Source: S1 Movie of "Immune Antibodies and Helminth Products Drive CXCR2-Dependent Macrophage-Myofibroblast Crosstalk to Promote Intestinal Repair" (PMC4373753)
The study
The authors infect mice with the intestinal roundworm Heligmosomoides polygyrus bakeri and study how gut lesions are repaired, and what antibodies, macrophages, myofibroblasts and the chemokine receptor CXCR2 do in this. Some steps are tested in cultured cells.

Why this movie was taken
It is a scratch-wound assay. Monolayers of primary myofibroblasts from mouse small intestine were scratched with a 200 µl pipette tip, then given medium from mouse bone marrow-derived macrophages. Conditions: 'control' (medium from unstimulated macrophages), 'L3IS' (medium from macrophages cultured with infective worm larvae, L3, and immune serum, IS), and 'L3IS +SB265610' (the same with a CXCR2 antagonist, 1 µM). Images are greyscale, apparently unstained; the methods give a 10x phase objective. Stills are at T = 0, 30 and 48 h. There are 9 frames, one labelled image at a time; they probably run through the three times for each condition in turn (order inferred from the first and last frames), so this is not one continuous recording. Scale not stated.

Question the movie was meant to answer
Does the macrophage medium affect how the scratched area changes over time, and does the CXCR2 antagonist alter this?

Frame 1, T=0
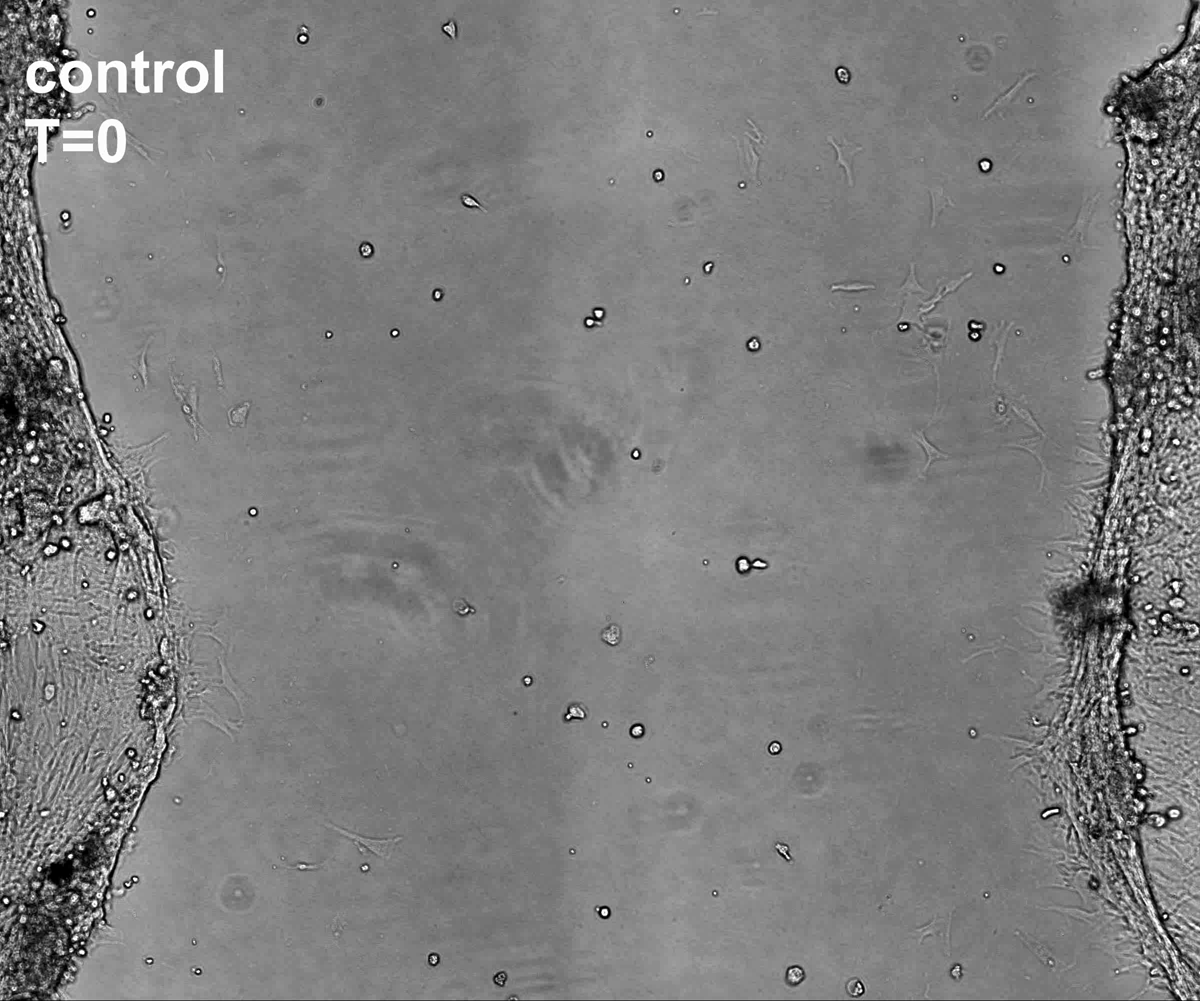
Primary myofibroblasts from mouse small intestine are sitting at the two margins of a fresh wound, in the baseline state before any closure can be judged. In the gut these contractile, matrix-secreting cells lie beneath the epithelium and help repair lesions by migrating, pulling on the tissue and depositing matrix. Here a scratch has opened their sheet, and the cells can refill it by crawling in or dividing. The experiment asks whether macrophage-secreted factors alter that refilling, and whether CXCR2, known from other work as a receptor for chemokines such as CXCL1 and CXCL2, is needed. This control gets medium from unstimulated macrophages.

The sheet is dense, with elongated cells running in parallel along thickened, cord-like borders, probably because the contractile layer recoiled and bunched up when cut. Thin cell processes already reach from parts of both margins into the gap, so the edge cells are attached and may be starting to move. The gap is largely bare but not empty: scattered spindle-shaped and branched cells are spread flat there, probably survivors of the scratch, and could also seed refilling. The small, round, phase-bright bodies are probably detached or dying cells.

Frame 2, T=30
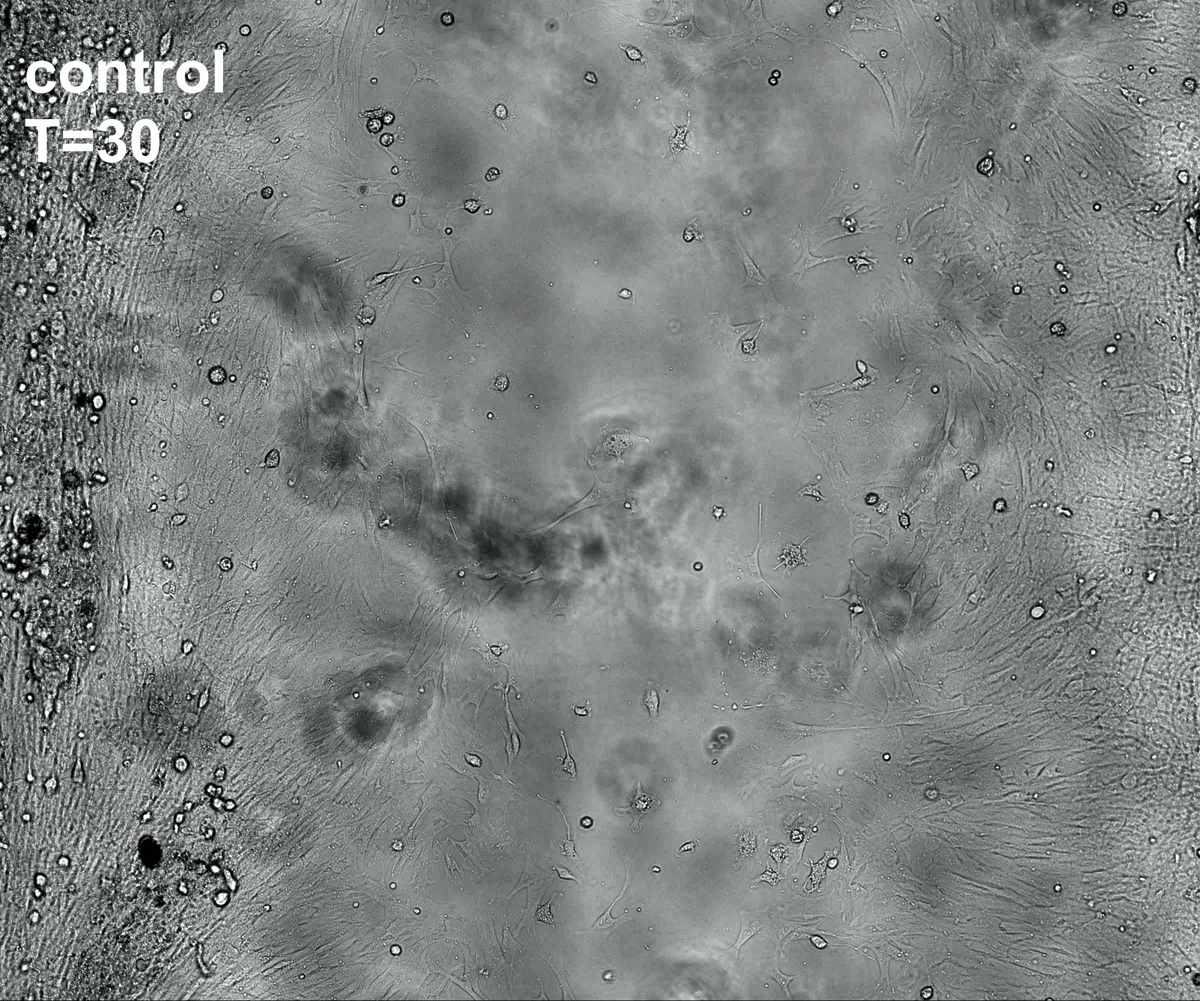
The myofibroblasts are refilling the wound from both sides, even in medium from unstimulated macrophages, so some repair needs no worm or antibody stimulus. By 30 h a thin, near-continuous sheet lies well beyond each original margin, leaving a sparsely populated central strip perhaps half the starting width. Cells near the old left edge still run along the wound, but those farther out fan toward the gap. This suggests directed crawling, probably by actin-driven protrusion at the front and traction on the substrate, with followers aligning behind.

The thick, cord-like borders are no longer distinct, probably because bunched edge cells spread out and thinned as they left. Scattered spindle-shaped and branched cells still occupy the centre and appear more numerous, fitting advance scouts, survivors or their progeny. Division may contribute: two stills 30 h apart cannot separate it from migration. The blurred dark patches are probably out-of-focus floating material, not closure.

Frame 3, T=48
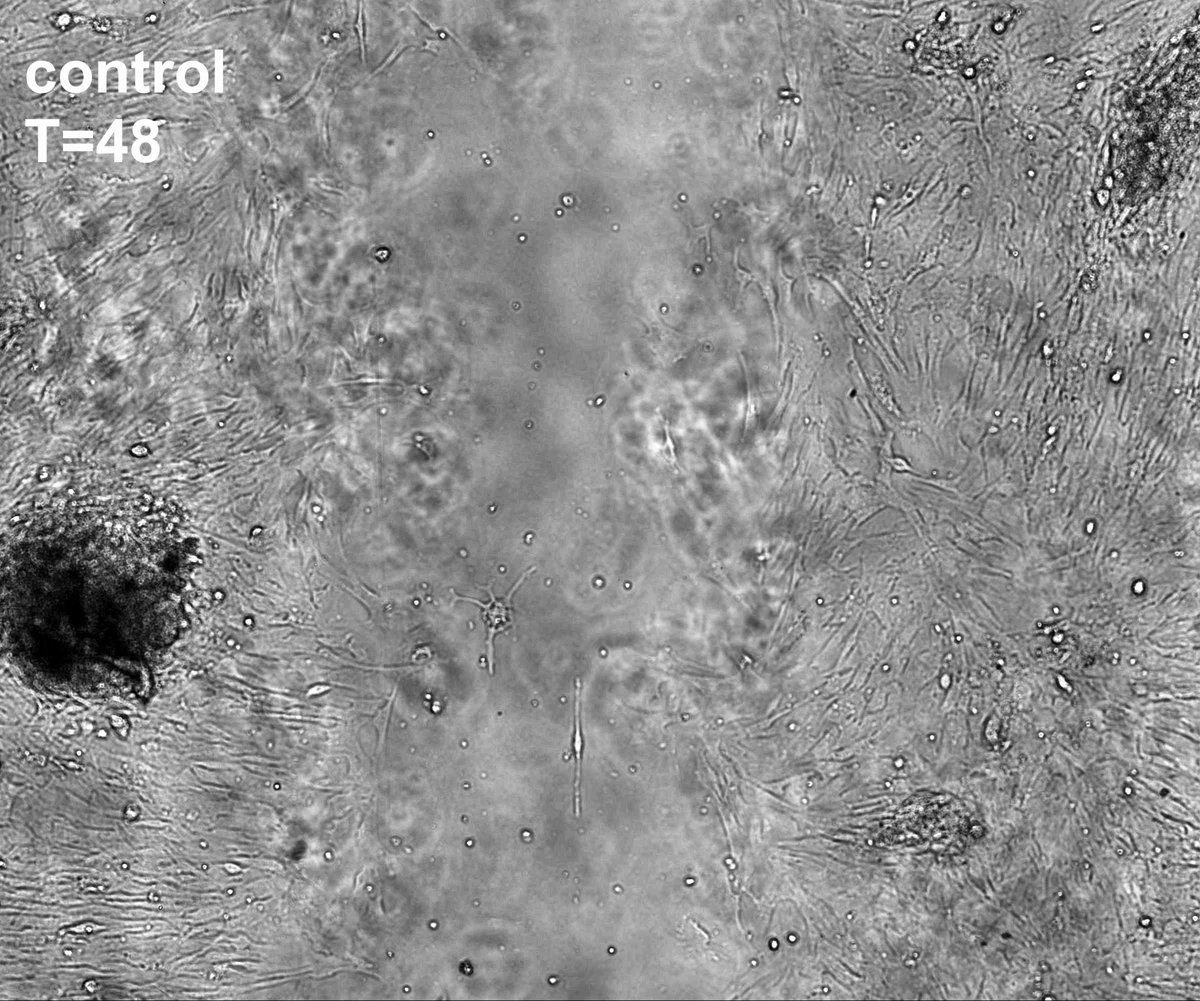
The control myofibroblasts have still not closed the wound at 48 h, although they keep advancing. Sheets from both sides now flank a sparse central strip about two-fifths narrower than at 30 h, or roughly a quarter to a third of the starting width. The mean rate is about half that of the first 30 h, so unaided repair is continuing, perhaps more slowly. On the left, most cells now lie in parallel across the wound axis, pointing into the gap. That fits directed crawling with neighbours aligning by contact, though such alignment could predate the cut and division could still add cells.

Few isolated cells remain in the strip, chiefly one branched and one long, straight, bipolar cell lying along the wound. The others may have been overtaken by the sheets or lost, but the landmarks do not match between stills, so this may be a different stretch of wound, and both the slowing and the change in cell direction are loose readings.

The dense, dark mass on the left, with cells radiating from its edge, is probably a multilayered clump of myofibroblasts, perhaps bunched by contraction and shedding migrating cells. Smaller clumps sit on the right.

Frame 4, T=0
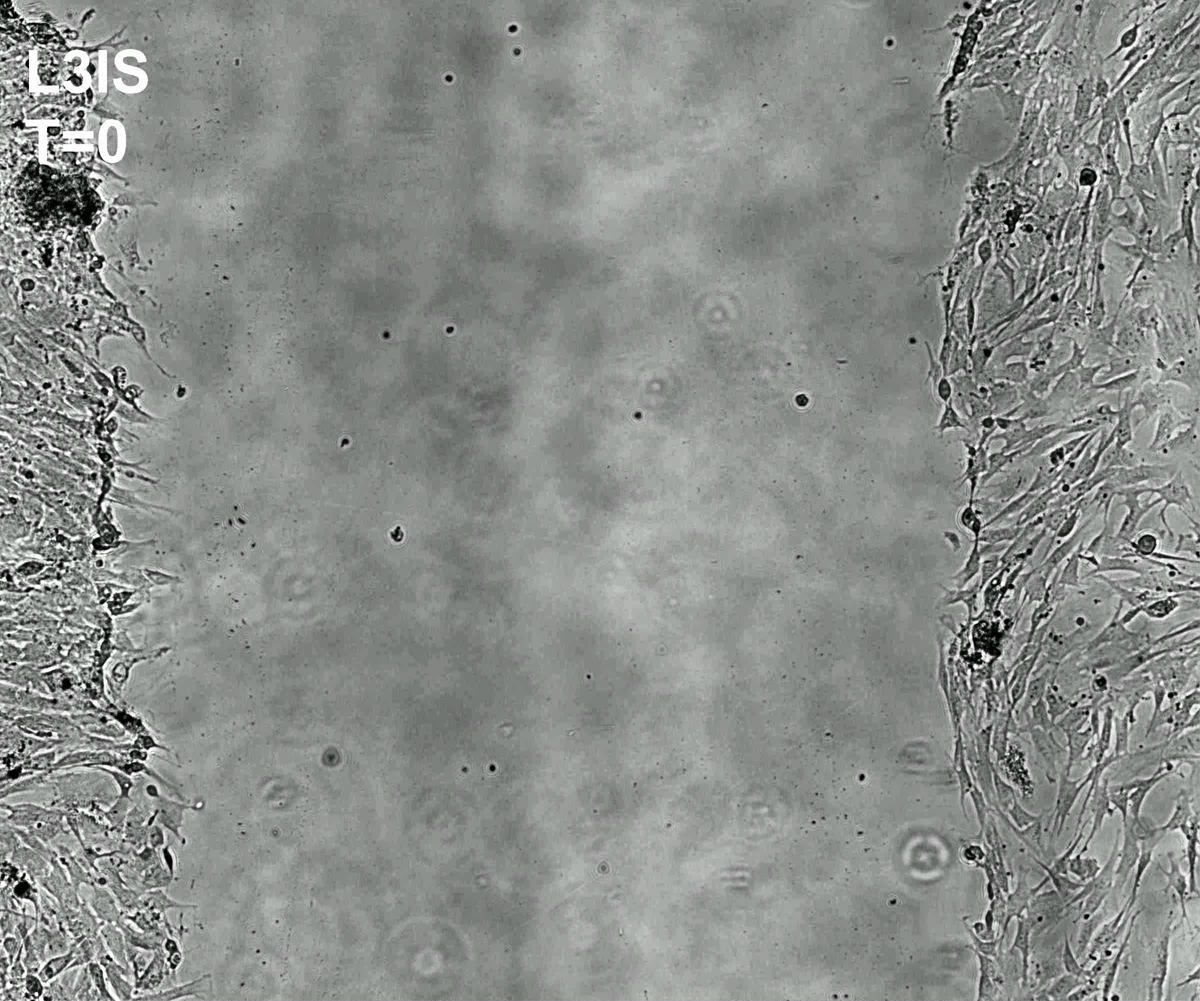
A separate monolayer of myofibroblasts has just been wounded, so the bare gap marks a new starting point and not a reopening of the control wound. This gap starts about a fifth narrower than the control's, so distance covered is a fairer comparison than fraction closed. These cells receive medium from macrophages that met larvae and immune serum. In earlier work, larvae plus immune serum raised transcripts for the CXCR2 ligands CXCL2 and CXCL3 in such macrophages, without needing the activating Fc receptor chain (PMC3828184). Such ligands may therefore be in this medium, but no effect can be judged yet.

Thin, tapering processes already extend from the left margin past a narrow, bunched cut edge. The control had early processes too, so they need not reflect the medium. This gap holds only scattered round bodies, probably debris or detached cells, and no spread survivors like the control's, so refilling here must start almost entirely from the margins.

Left-hand cells already lie across the wound axis, while many right-hand cells run obliquely or along the edge. Such alignment can therefore exist at the outset and is not by itself a sign of migration.

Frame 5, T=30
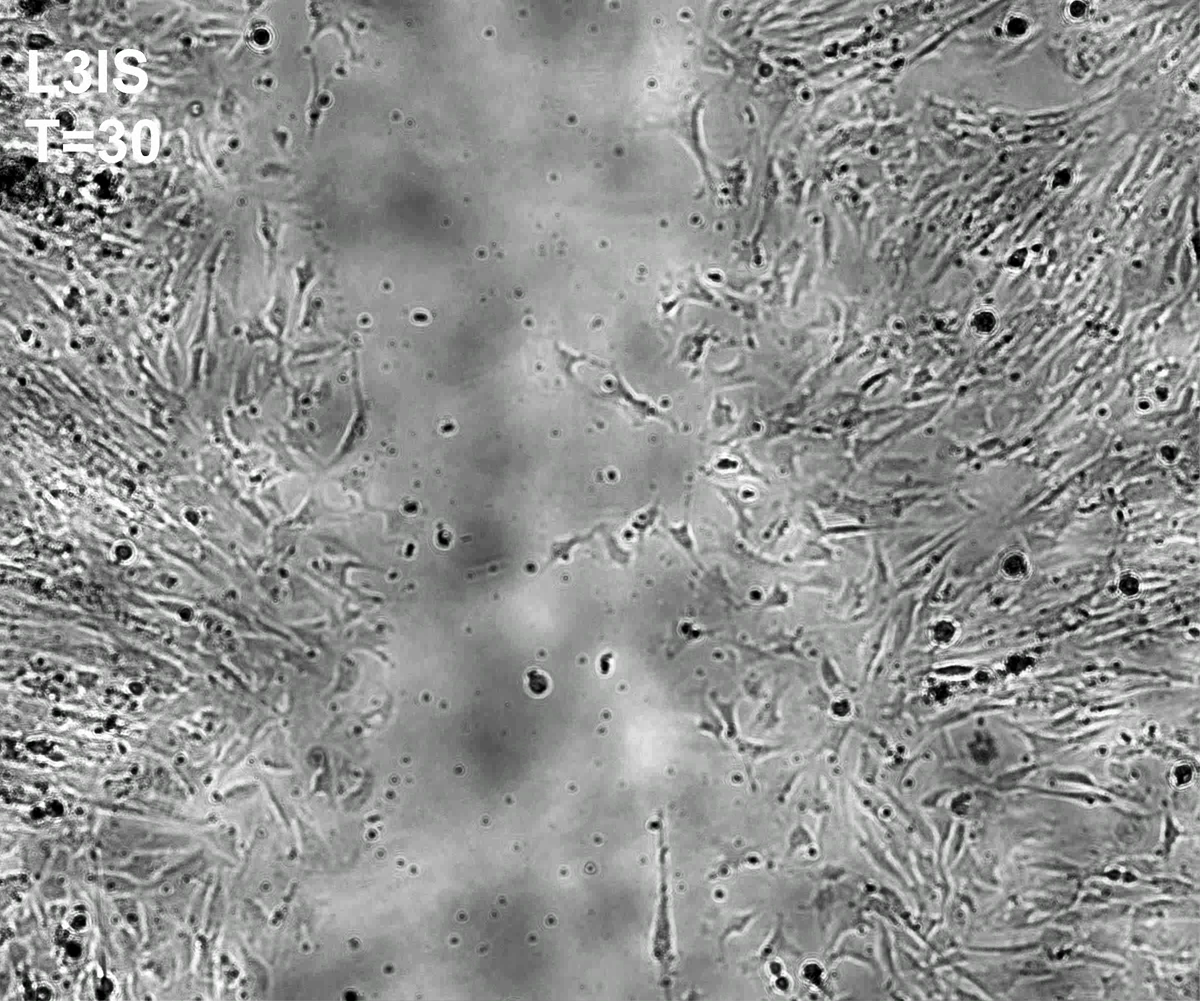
The myofibroblasts exposed to L3IS medium have advanced from both margins, leaving a central strip of about two-fifths of its starting width. The control kept a similar fraction, two-fifths to a half, of a wider wound, so its fronts had covered at least as much ground. This one field therefore shows no acceleration by 30 h. The dark clump at the left margin is still in nearly the same place, suggesting this is the same stretch of wound and that cells moved out past it.

Spread cells now lie in the gap, including a bipolar spindle along the wound and a loose chain reaching in from the right. Since no spread cells were there at the start, they or their parents probably crawled in from the margins, as the chain suggests, although a detached round cell could also have resettled. This makes the scout reading more plausible for the control too.

Behind the loose front, dense parallel streams run across the wound axis, while many left-hand front cells lie along it, so leaders seem to explore less uniformly than followers. The bunched cut edge has disappeared, probably as its cells spread. Division may also contribute, and any CXCR2 role remains untested here.

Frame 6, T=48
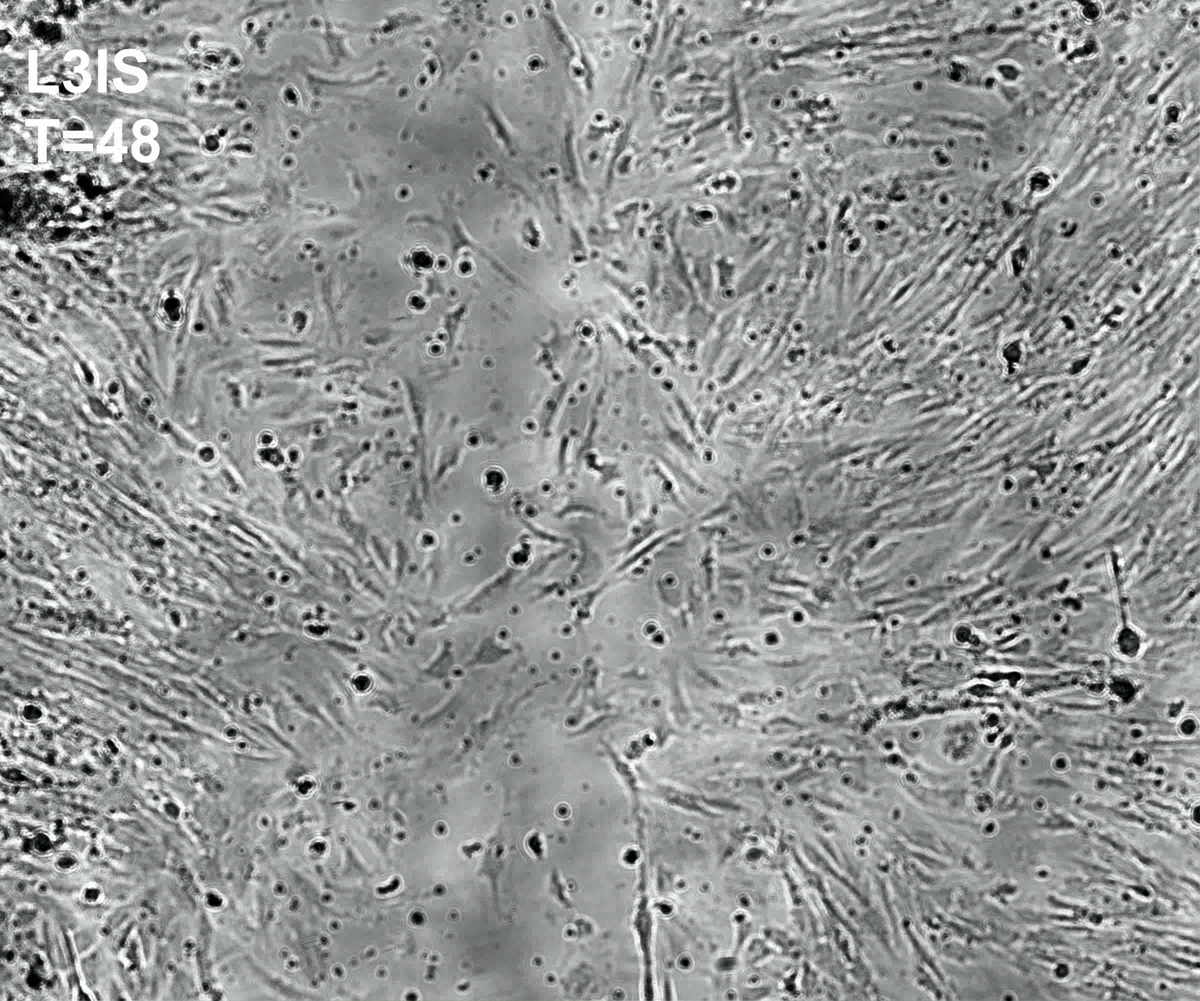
The myofibroblasts in L3IS medium have nearly closed their wound, with the two fronts meeting through the middle of the field. Only patchy gaps remain, about a tenth of the starting width on average, chiefly in the upper left and toward the bottom. The control still had a continuous sparse strip at 48 h, so closure is more complete here. But this wound began about a fifth narrower, and the fronts have covered about the same total distance as the control's. This field alone therefore does not show that macrophage factors made the cells move faster, and whether CXCR2 carries any signal is still untested.

The dark left-hand clump is still in place, so this is probably the same stretch of wound. The centre has filled with separate, thinly spread cells, including elongated ones spanning between the fronts, and remains looser than the streams behind. This looks like individual crawling followed by infilling, as expected of mesenchymal cells, rather than a cohesive sheet sliding shut. Many left-hand front cells that lay along the wound are replaced by cells lying across it, probably through reorientation or newcomers. Division may also have supplied cells.

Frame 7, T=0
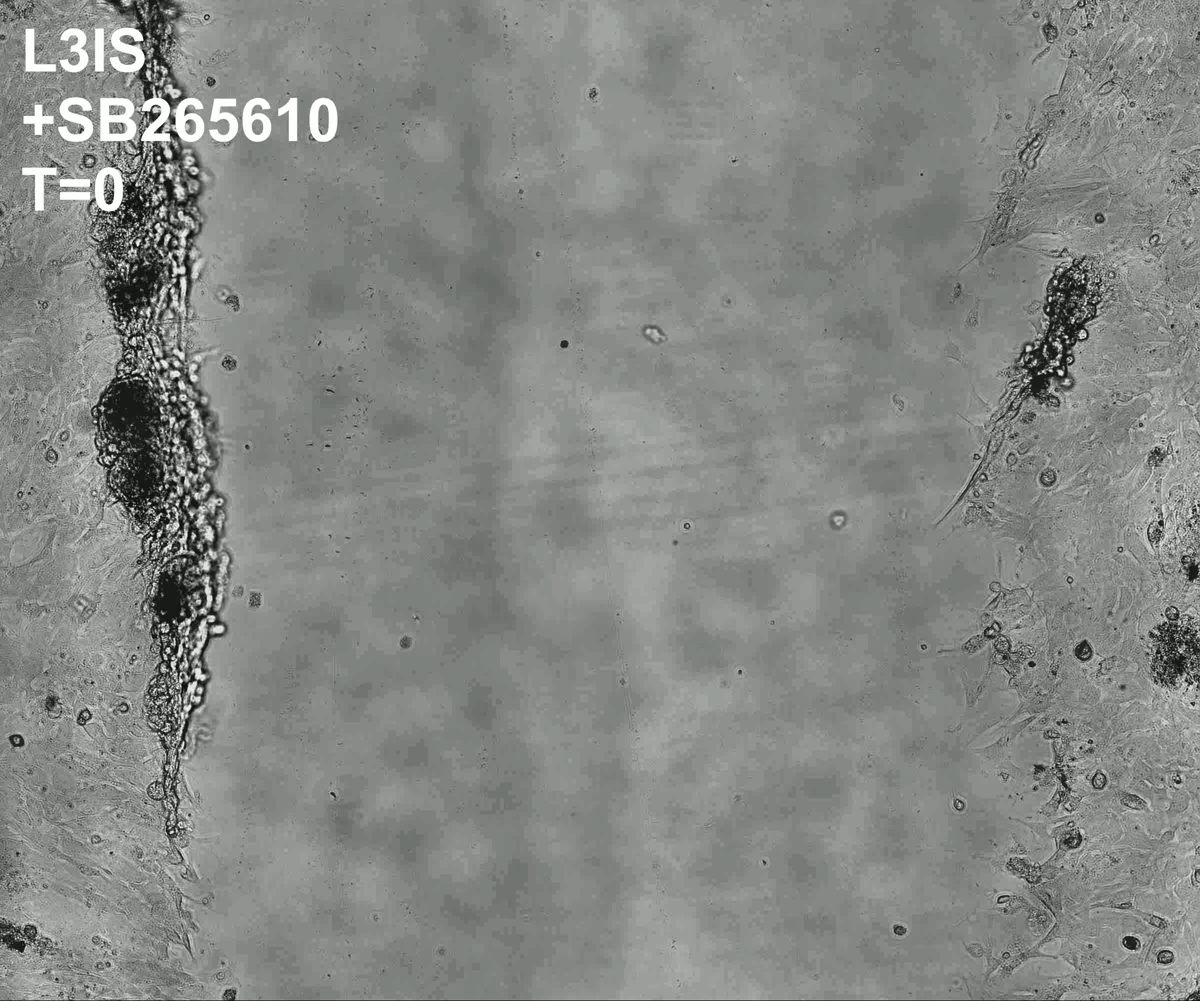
A third myofibroblast monolayer has just been wounded, so this bare gap is a new baseline and says nothing yet about drug action. These cells get L3IS medium plus SB265610, which blocks CXCR2. The macrophages have already secreted their factors, so the antagonist should act mainly on how the myofibroblasts respond, including to any CXCR2 ligands they make themselves. The gap is as wide as the L3IS wound was at the start, which makes these two a fair pair.

The left margin is heaped into a thick ridge of rounded cells with dense clumps, probably where the cut sheet peeled back and contracted on itself. The right margin is mostly thin and ragged, with one compact clump and tapering processes already reaching into the gap; these probably formed before the drug could have acted. As in the L3IS wound, no spread survivors lie in the gap, so refilling must come from the margins. A faint, fine line runs along the bare surface, probably a score left by the pipette tip that crawling cells could follow. The ridge could supply cells or hold them back, so uneven advance from the two sides need not reflect CXCR2 blockade.

